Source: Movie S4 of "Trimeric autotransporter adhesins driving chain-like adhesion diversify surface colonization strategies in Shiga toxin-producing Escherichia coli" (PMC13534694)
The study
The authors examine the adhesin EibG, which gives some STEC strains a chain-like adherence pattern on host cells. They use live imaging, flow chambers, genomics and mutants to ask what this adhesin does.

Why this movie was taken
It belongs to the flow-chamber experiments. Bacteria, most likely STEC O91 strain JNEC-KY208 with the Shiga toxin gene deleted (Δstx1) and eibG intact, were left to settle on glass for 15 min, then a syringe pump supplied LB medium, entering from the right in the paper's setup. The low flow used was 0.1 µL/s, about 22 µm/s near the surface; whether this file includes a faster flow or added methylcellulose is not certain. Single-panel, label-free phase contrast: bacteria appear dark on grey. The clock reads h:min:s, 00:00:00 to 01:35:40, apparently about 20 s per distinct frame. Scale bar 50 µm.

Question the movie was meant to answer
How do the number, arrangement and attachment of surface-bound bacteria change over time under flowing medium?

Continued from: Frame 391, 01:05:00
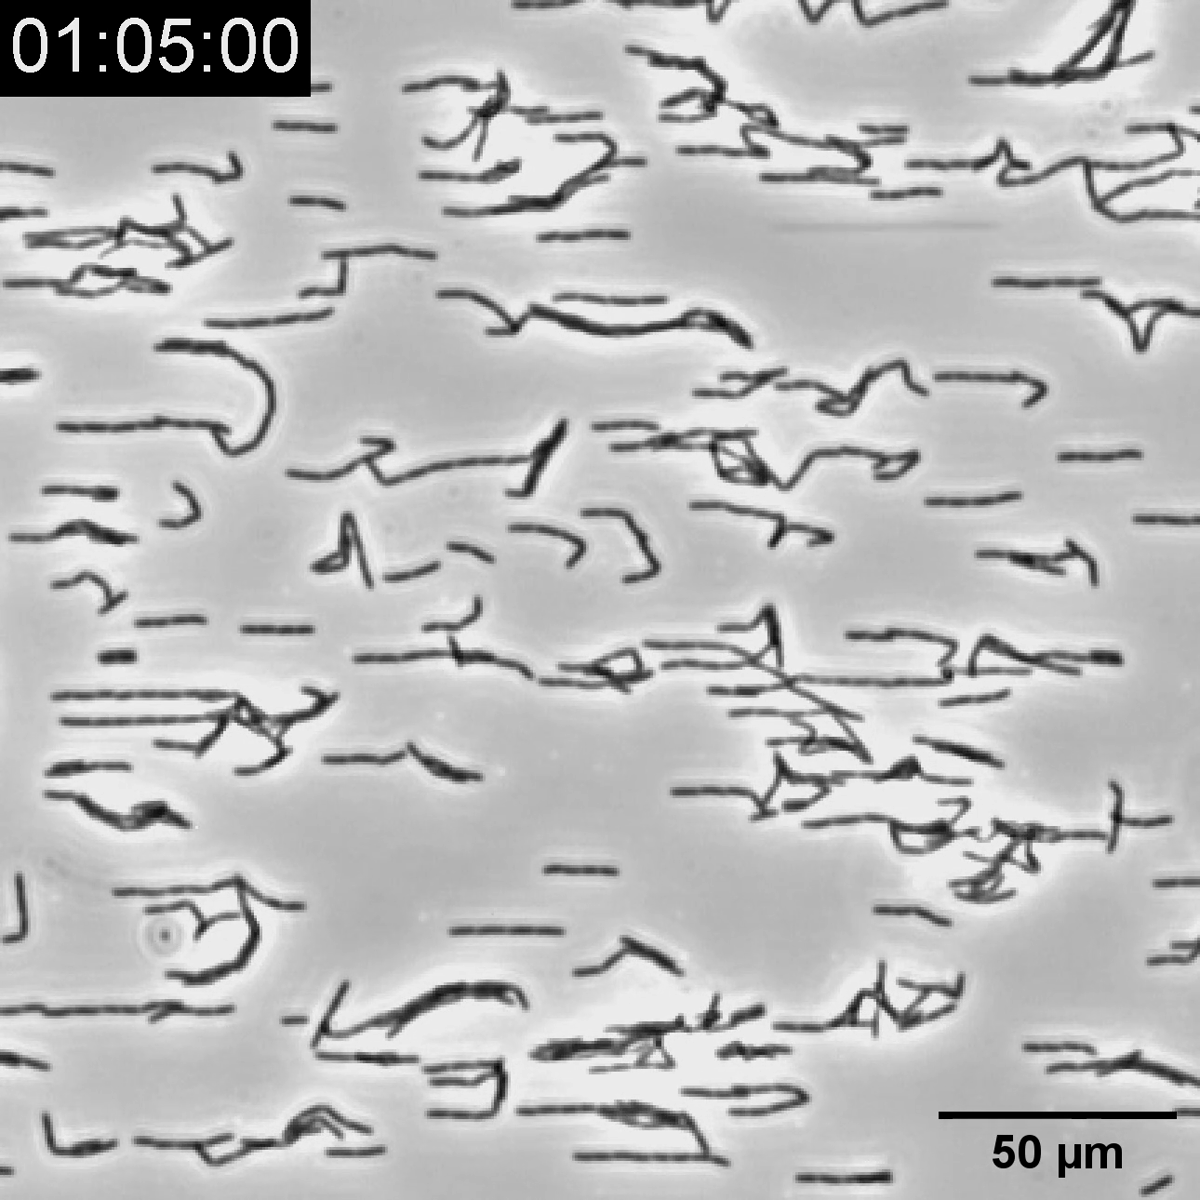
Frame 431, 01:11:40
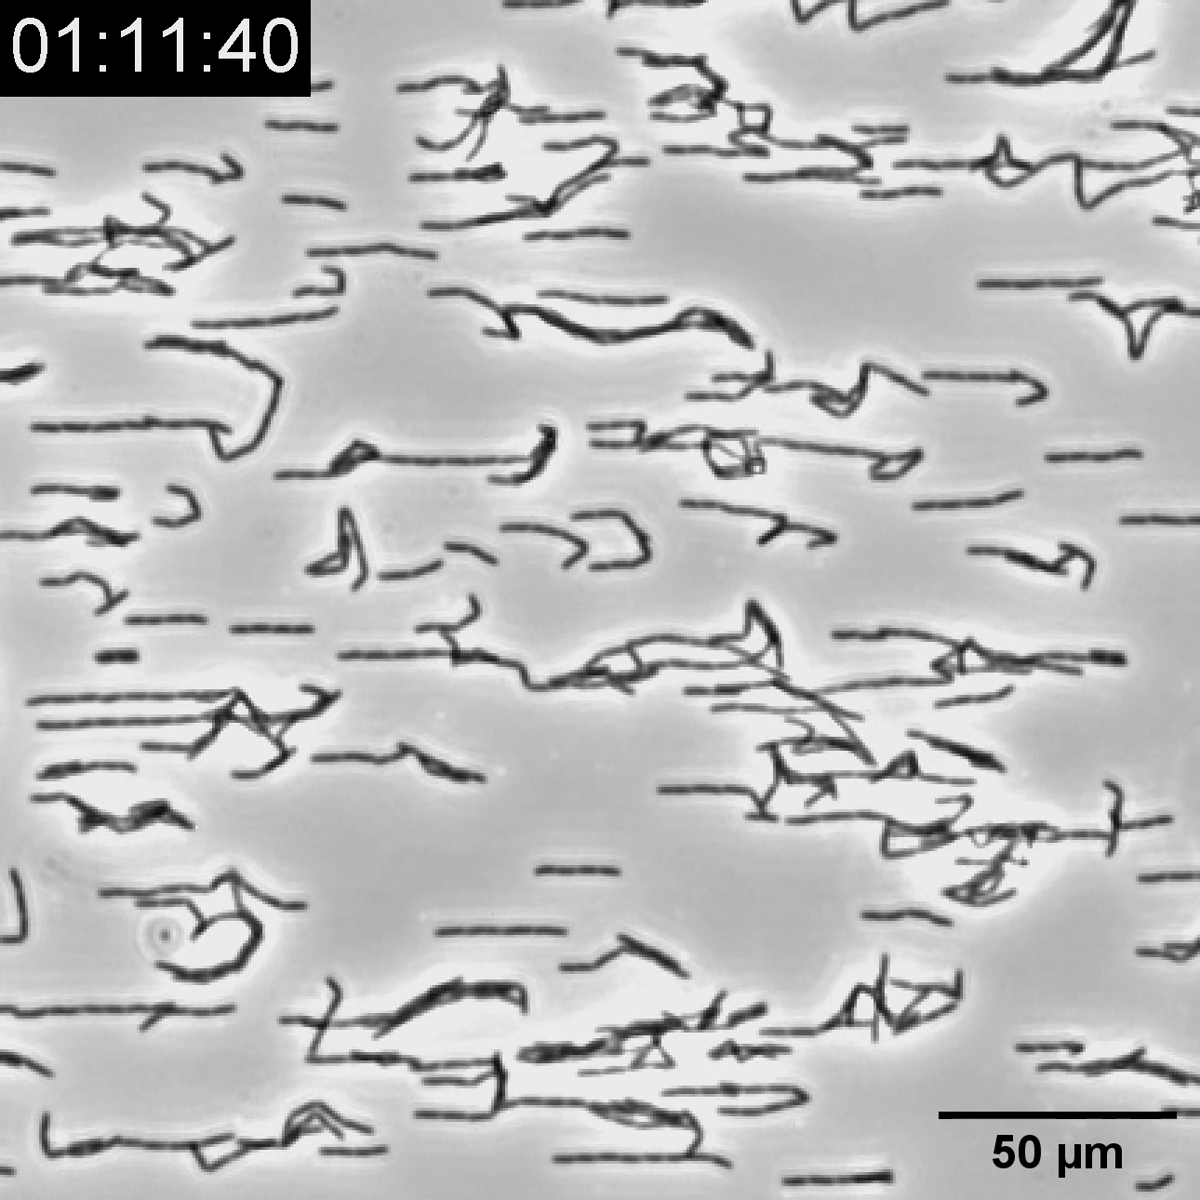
The bacteria keep growing at the recent pace, and their chains now shed accumulated bends in sudden steps. Isolated straight chains gain about 12–15% in under seven minutes, mainly downstream, which fits doubling in roughly 35–40 minutes.

The reshaping goes both ways. A zigzag chain lies nearly unchanged until 01:08:20, but by 01:09:30 its kink has packed into a compact bundle and the long segment beside it is straight. Between 01:07:10 and 01:08:20, a deep V next to a box-shaped group similarly gives way to a straight chain, leaving a small extra loop on the box. Probably a local hold slips, drag pulls the free stretch straight, and slack folds onto neighbouring cells.

Elsewhere, a cross-link between two chains lets go by 01:07:10 and its free arm curls downstream; both chains remain attached. So the layer I described as knitting together is still being remodelled, with some contacts failing while others form. I see no clear wholesale loss, and EibG's role in these contacts remains untested.

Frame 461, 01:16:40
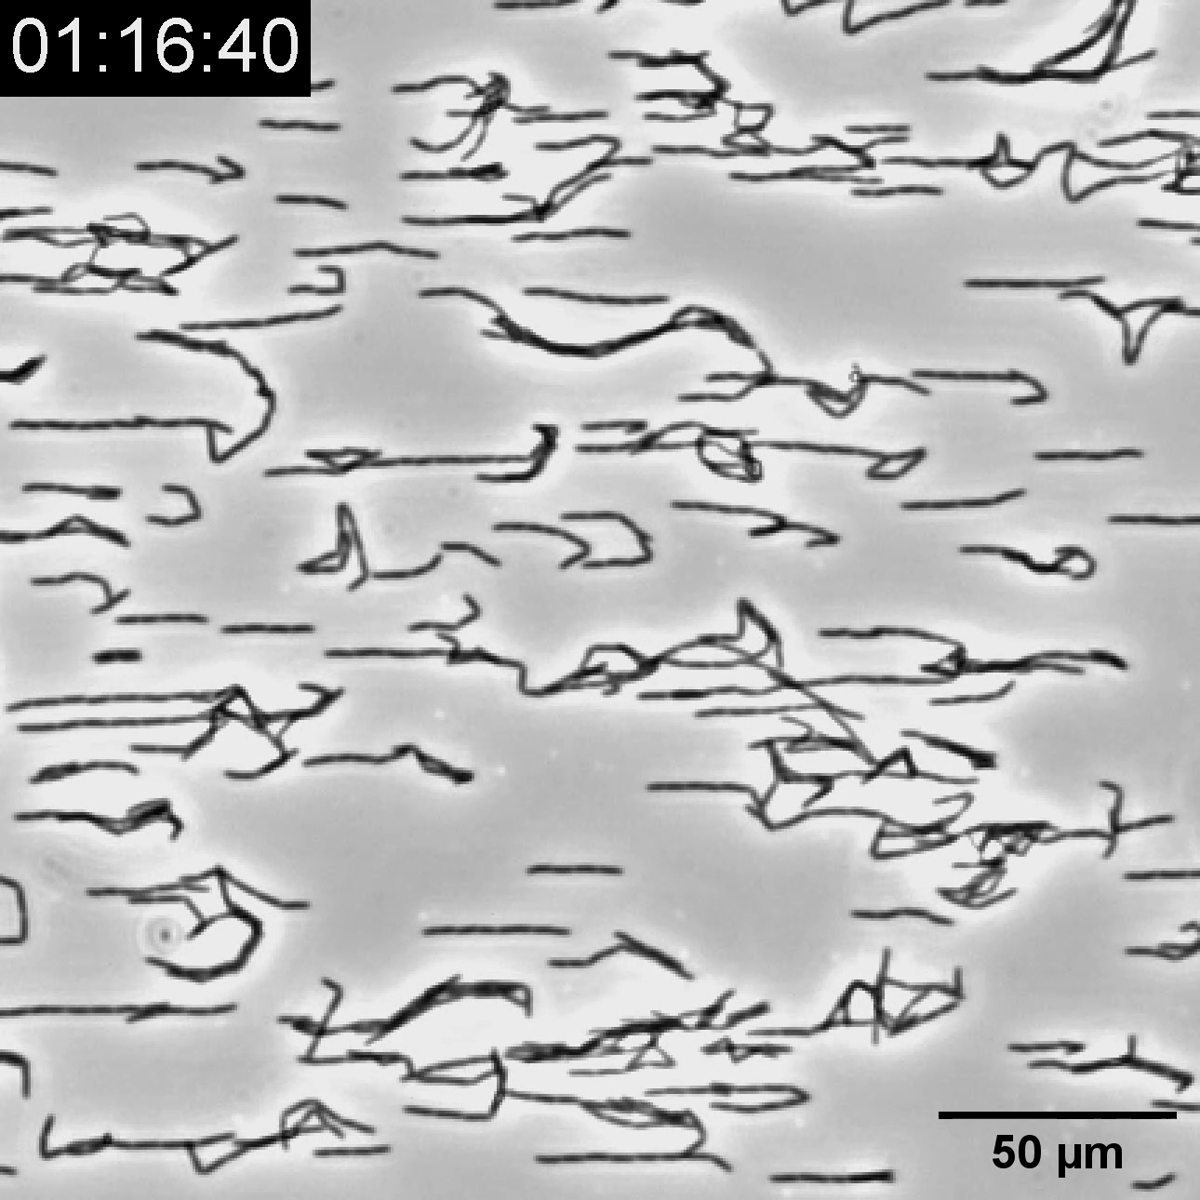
The bacteria keep growing at the earlier pace, and bent chains are now closing on themselves into loops and bundles. Isolated straight chains gain about 10% in five minutes, still mainly downstream, implying doubling in roughly 35 minutes, with no sign of crowding or nutrient limitation; a sharper image from 01:13:10 makes every cell look slightly thicker and longer, which is not growth.

One chain's upstream hook curls into a closed ring by about 01:14, and a raised hump on another flattens against its own chain. Elsewhere, a triangular fold at a chain crossing packs into a small knot. Drag and growth probably push slack against the chain until cells touch. Such rings hold without further visible change, though this does not separate adhesion, by EibG or otherwise, from simple trapping.

Free downstream stretches still straighten: a zigzag bundle pulls into line while its upstream end turns across the flow. A wavy bundle sags further, smooths its kink and meets the next chain upstream. I see no clear losses, so added mass stays on the glass.

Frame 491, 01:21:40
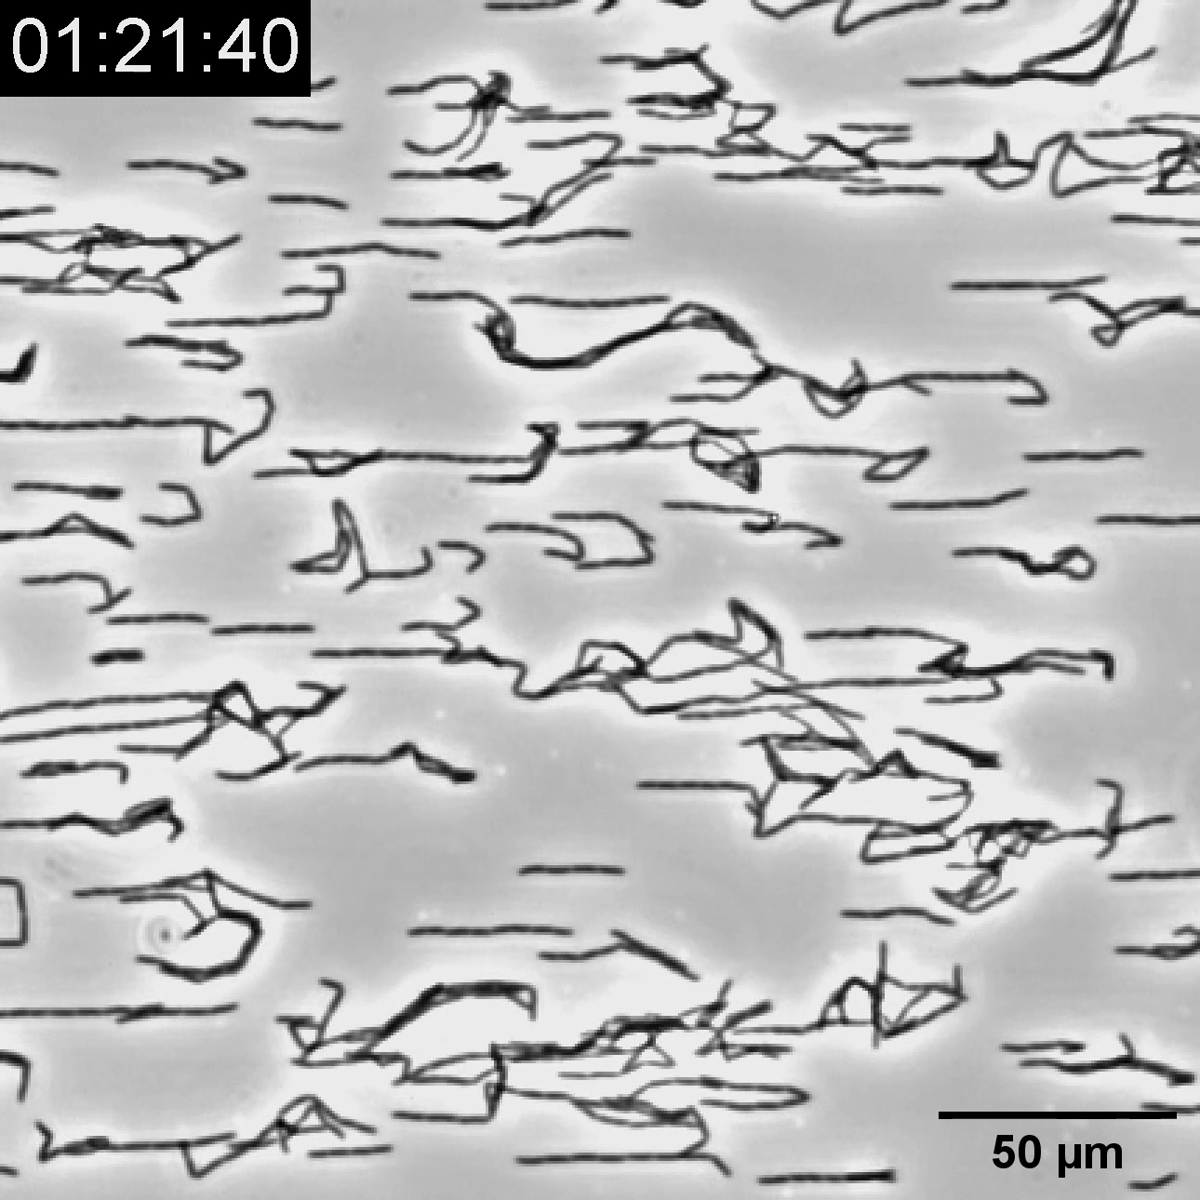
The bacteria still double in roughly 35 minutes, and the load on one chain now exceeds what its joints can hold. Isolated straight chains gain about 10–11% in five minutes, mainly downstream. A broad arc joining two chains stays continuous until 01:19:10, then parts by 01:20:00. Both pieces keep their places: one stump curls downstream, and the other folds back beside its own chain. Drag on the bowed arc probably opened a pole-to-pole link, or a contact between two chains, while attachment to the glass held.

Over the same 50 seconds, a deep V elsewhere collapses into a small loop, another sudden release after slow change. A chain growing downstream meets a bundle and buckles sideways by about 01:20:50, supporting compression between an obstacle and a hold. Several more upstream ends fold, one touching a neighbouring hook, and the wavy bundle packs into a steep fold at its downstream side.

At 01:21:30 the downstream tips of over a third of the free chains shift sideways together, and drift back ten seconds later, while their upstream ends stay still. A small waver in the flow probably moves them, so the anchor is still upstream even in long chains.

I see no clear losses, so breaking a chain need not release its cells. EibG's part in either hold remains untested.

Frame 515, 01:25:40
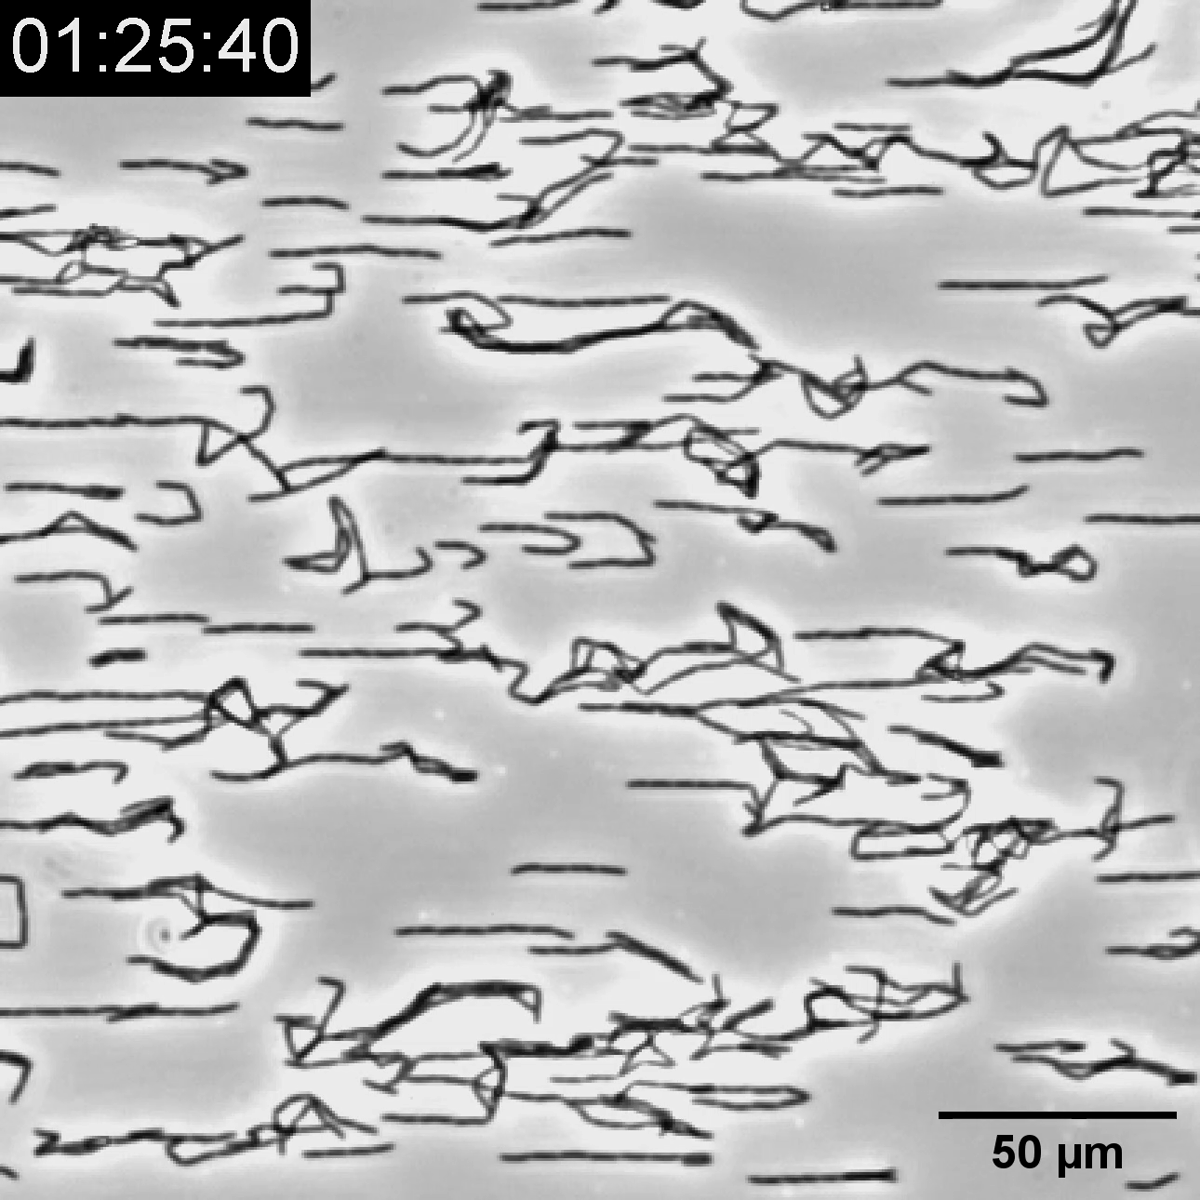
The bacteria keep doubling in roughly 35 minutes (straight chains gain about 8–9% in four minutes, mainly downstream), and several strained links now give way together. At 01:24:10 the downstream tips of nearly a third of the free chains swing aside and return by 01:24:20, so the flow probably wavered. In that same ten-second step a long chain in the central network lets go of an angular cluster, a spiky frame elsewhere topples into a crossed lattice, and a U-shaped link joining the upstream parts of two chains collapses onto them. Growth and steady drag had probably loaded these links, and the sideways push released them. The freed central chain straightens downstream, yet both pieces stay put, again separating failure of contacts from detachment from the glass.

The wavy bundle behaves differently: its downstream fold shifts about 9 µm downstream over several minutes as its sag flattens. This gradual shift probably reflects slow slip plus growth, rather than one hold snapping. An open loop at one chain's upstream end collapses into a flat bundle between 01:22:20 and 01:23:00.

Between 01:25:20 and 01:25:40, an arm about 15 µm long newly bridges two groups. That is too fast for growth; probably a segment swung across, or a drifting chain was caught. I see no clear losses.

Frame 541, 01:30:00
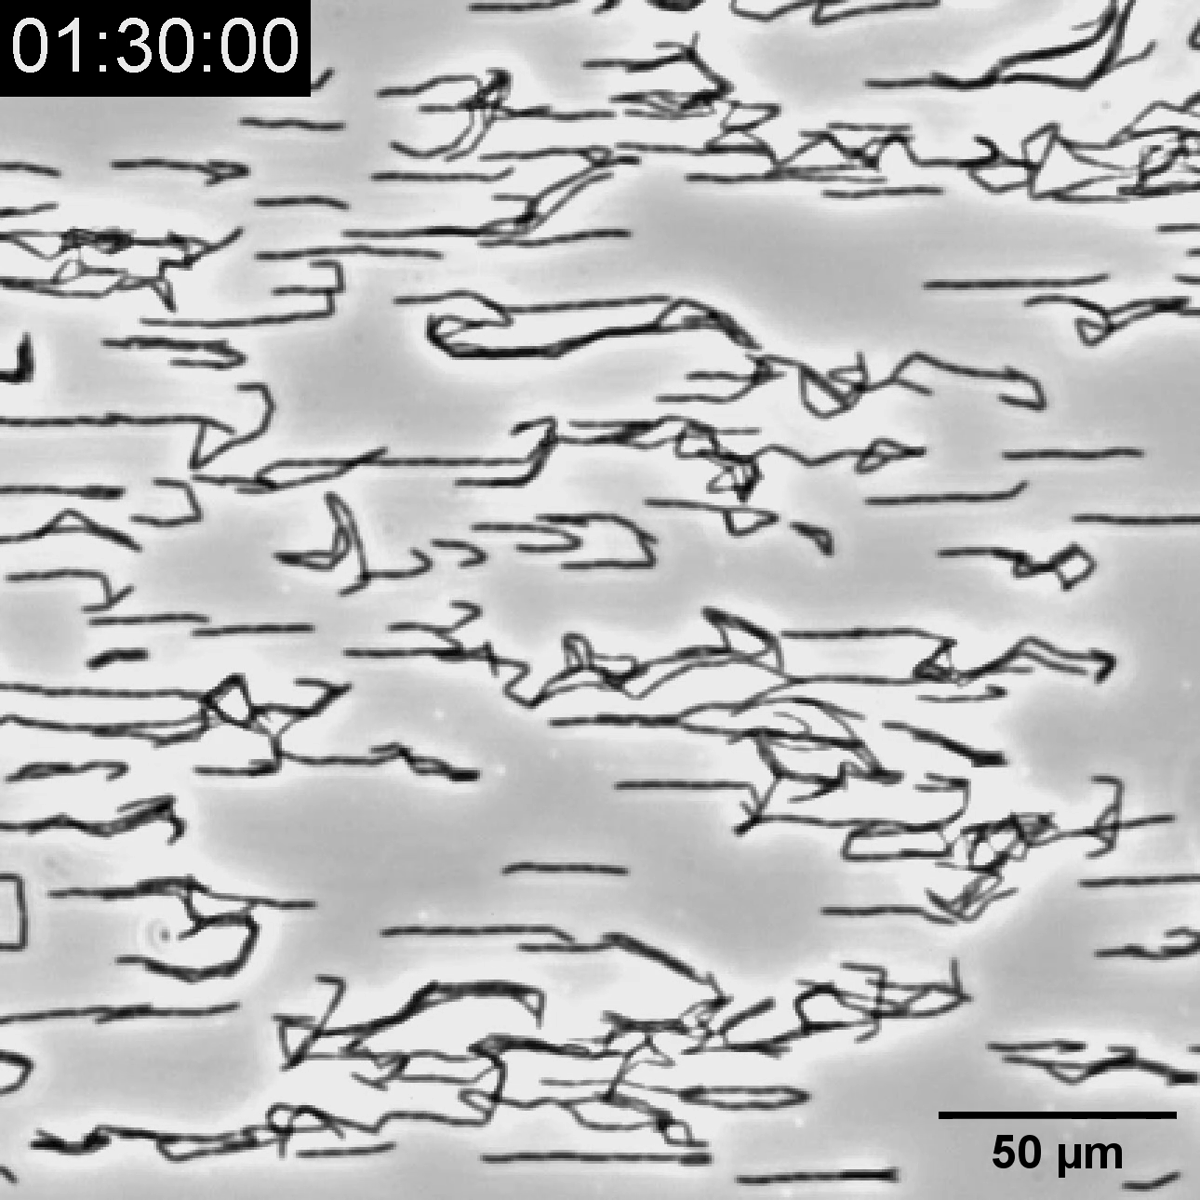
The bacteria keep doubling in roughly 35 minutes (isolated straight chains gain about 8–9% in just over four minutes, mainly downstream), but some freed cells no longer stay put. A chain tied to the central network keeps its downstream end until 01:26:30, then loses about 11 µm by 01:26:40, with no matching fold nearby. In the same step a short chain parts from its upstream neighbour; the freed tail swings round to hang downstream and is gone by 01:27:10. Probably pole-to-pole links failed and flow carried off cells without their own hold.

At 01:28:10–01:28:20 the layer sways as a whole: the downstream tips of about two thirds of the free chains swing the same way, while upstream ends stay still, and they drift back by 01:28:50. Meanwhile a small bundle loses about a fifth of its cells, a hairpin chain below the network comes off its neighbour though both remain, and another chain, at least 25 µm long, swings into the group beside it and stays. One waver in the flow can thus break, shed and make contacts.

Slow yielding continues too. The wavy bundle's downstream fold shifts about 4 µm and opens into a rounded loop, and a diagonal bridge between two groups lies down along the flow as its junction moves 5–6 µm downstream. Whether EibG provides these holds remains untested.

